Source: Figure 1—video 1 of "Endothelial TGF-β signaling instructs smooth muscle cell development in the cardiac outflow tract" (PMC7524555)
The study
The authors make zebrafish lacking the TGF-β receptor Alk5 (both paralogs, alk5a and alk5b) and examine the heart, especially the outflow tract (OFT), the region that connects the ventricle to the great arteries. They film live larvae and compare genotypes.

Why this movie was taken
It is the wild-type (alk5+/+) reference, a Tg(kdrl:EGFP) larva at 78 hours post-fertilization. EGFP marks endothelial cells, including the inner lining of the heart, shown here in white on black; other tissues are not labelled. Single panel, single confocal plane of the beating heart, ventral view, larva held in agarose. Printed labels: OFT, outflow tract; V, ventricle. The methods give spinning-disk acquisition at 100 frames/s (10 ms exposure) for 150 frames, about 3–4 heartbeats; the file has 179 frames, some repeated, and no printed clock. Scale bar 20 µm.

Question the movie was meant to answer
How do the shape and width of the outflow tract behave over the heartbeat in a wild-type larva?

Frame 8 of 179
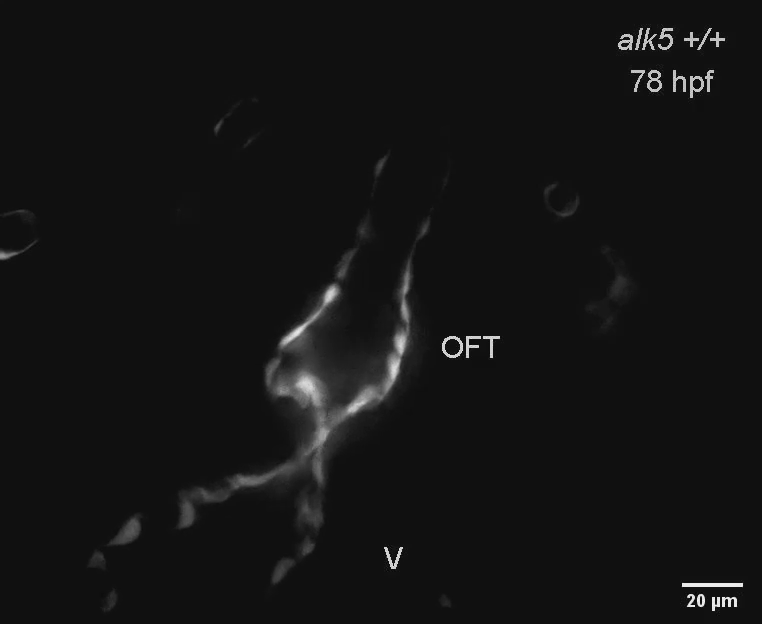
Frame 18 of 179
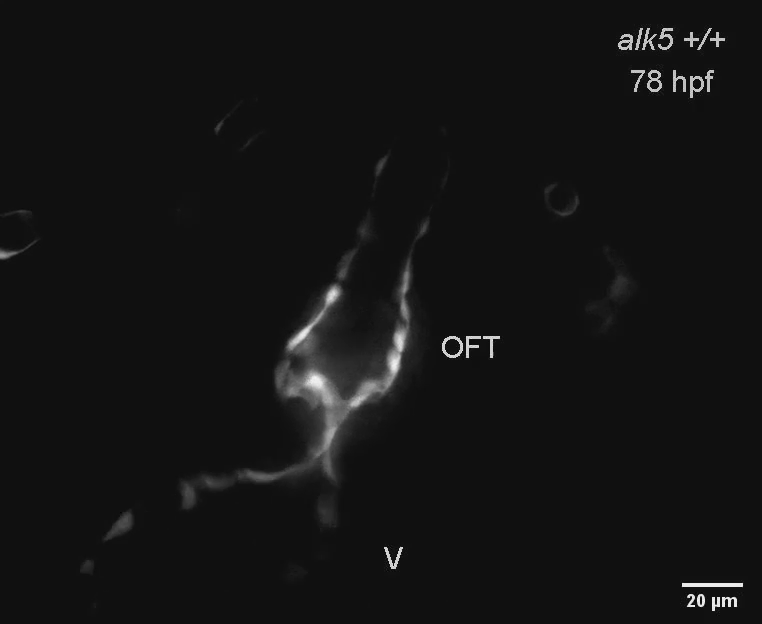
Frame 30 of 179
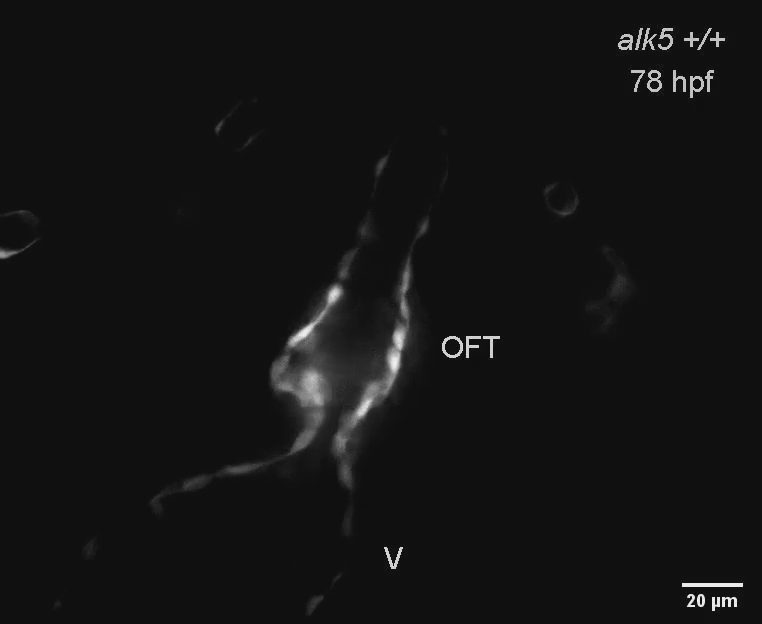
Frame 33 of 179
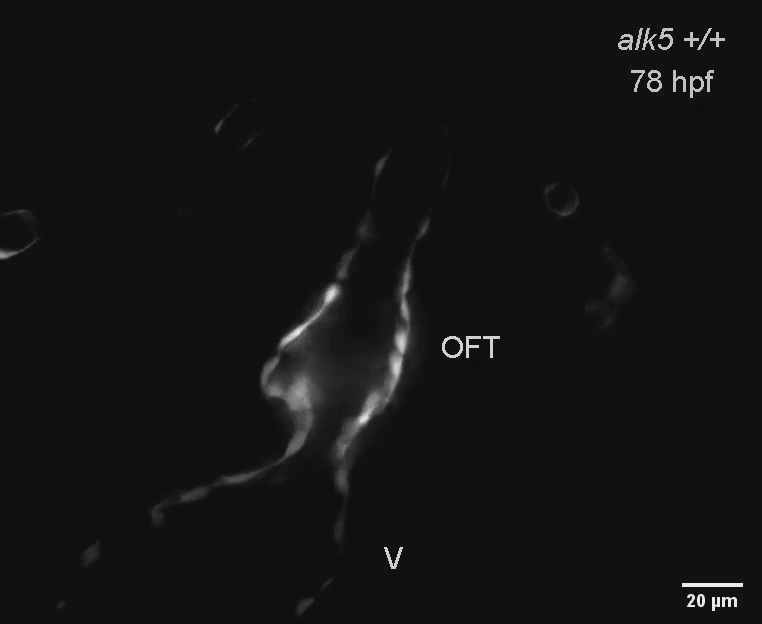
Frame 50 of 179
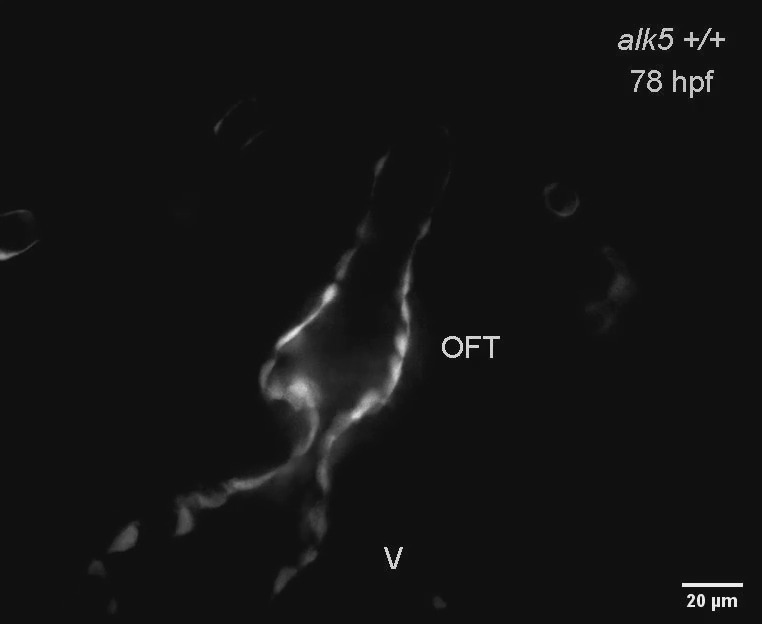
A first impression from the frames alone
The OFT takes up nearly all its widening at the start of visible ventricular contraction, then plateaus while the chamber keeps shrinking. Seen in each recorded contraction: the OFT base is close to its fullest by about frames 36, 82, 130 and 176, while the visible ventricular walls still have most of their inward travel ahead and the lining is still smooth. An elastic reservoir fed steadily would be expected to swell throughout ejection. Inference: the wall may stiffen with stretch, drainage may quickly match inflow, unseen ventricle may contract earlier, or early widening may be pulling by the opening neck. Each has a different meaning for what a compliance defect would look like in mutants.

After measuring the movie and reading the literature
Fish heart outlet fills early, then stays full
In one normal fish larva the elastic vessel at the heart's exit reaches about 90% of its widening while at least half of the pump's visible shrinkage is still to come, and blood is already leaving it fast before it is full; why it stops widening was not tested.

Cause first: these movies cannot show why the outflow tract stops widening. That needs outflow and ventricular volumes, pressure, or a wild type with its ventral aorta blocked. None is available here.

What is seen is solid. In one wild-type larva, 4 of 4 contractions, the OFT takes most of its widening in about 60 ms and then holds for about 100 ms. When its area reaches 90%, 71-78% of the visible ventricular area excursion is still to come; beside the neck, where the wall moves first, only 51-57% is. Repeated frames were removed, the beat rate agrees with the paper's heart rates, and edge threshold matters little. The left ventricular corner first swings outward as the base descends.

The reader expected a steadily fed elastic reservoir to swell throughout ejection. It need not: a leaky one fills until outflow equals inflow. Brightfield of the same larva fits this in 3 of 3 beats. Cells in the ventral aorta turn from sharp to blurred with 93-94% of the ventricular blood signal left and stay blurred until it has emptied, while the OFT is 90% dark with 50-73% left. Early fast outflow is thus seen; its volume is not.

The genotype comparison is weaker than it looks. At 90% OFT width, wall travel left is 51-79% in the wild type, 47-73% in the one rescue (2 beats), and 9-36% in the one mutant (3 beats), which by genotype should lack a ventral aorta. That order fits drainage. But OFT rise time is 7 frames in the mutant and 8 in the rescue, so the mutant differs mainly because its ventricle empties sooner. In mutant brightfield the ventricle has lost 37-40% of its signal when the OFT has gained only 20%. The mutant OFT also plateaus, and each movie shows a different stretch of ventricle. I therefore keep the mutant contrast as a lead only.

A linear leaky-reservoir model fits at R2 0.91, or 0.97-0.98 if inflow precedes visible emptying by 20-30 ms, so unseen early emptying probably contributes. Neck pulling alone is unlikely, because lines ~46 µm away widen about one frame later with the same shape. Stiffening is untested.

The paper plots expansion only as one amplitude per larva in all six figures viewed where it or the ventral aorta appears. The nearest opened paper, PMC6779468, tracks OFT red cells at 1000 fps without, in passages read, this phase relation. What remains new is a small one: the phase of filling, in one larva per genotype, as something worth measuring beside amplitude.

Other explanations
1. Earlier or unseen ventricular emptying: ~20% as main cause, probably a contributor. For: the 20-30 ms advance the fit needs, and the wall beside the neck moving first. Against: brightfield, which looks through the depth, still has 50-73% of the ventricular signal at 90% OFT filling, 3 of 3 beats. Darkness is not volume.
2. Wall stiffening with stretch: ~12% alone; can coexist with drainage. For: swelling stops abruptly. Against: it does not remove blood, and fast outflow begins before the plateau. Adult trout bulbus is reported 'r-shaped', most compliant near peak pressure (PMC8596013). Untested in larvae.
3. Opening neck or descending base pulls the OFT open: ~6% as sole cause, likely adds at the base. For: amplitude largest at the base; neck opens first. Against: lines up to ~46 µm away widen about one frame later with the same shape, and OFT blood darkness rises too.
4. Playback, focus or threshold artefact: ~2%. Four of four contractions agree; repeats removed; thresholds leave the result.

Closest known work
Nearest opened: PMC6779468 (by keyword). Same: beating zebrafish OFT with endothelium and red cells, 1000 fps, 56-144 hpf, flow reversing until the valve works. Differs: in the passages read, OFT filling is not set against ventricular emptying.
PMC8596013 (opened by keyword): bulbus as windkessel with r-shaped inflation; adult trout, ex vivo, no timing in the beat.
PMC7524555 (source, opened): same movies, amplitude only.
Seen only as search openings: PMC3402486 (chick OFT biomechanics), PMC8284633 (volumetric zebrafish wall and blood-cell imaging), PMC4735684 (elastin b and the bulbus).
Left as new: the phase relation itself, in one wild-type larva, with one rescue and one mutant. Saturation of a leaky reservoir is textbook physics (established knowledge).

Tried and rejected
First neck-gap measure failed and was replaced by peak-to-peak distance. First folding script crashed. Line 100 unusable for width; right-wall row 600 loses the wall; rescue OFT row 410 and rescue right wall at row 650 jump or fail. Leaky-reservoir fit not used as proof. My earlier statement that the rescue keeps 62-76% is narrowed: another row gives 47%. My earlier claim that the mutant OFT follows ventricular emptying is withdrawn as too simple. The premise that a fed elastic reservoir must swell throughout ejection is rejected: a leaky one saturates.

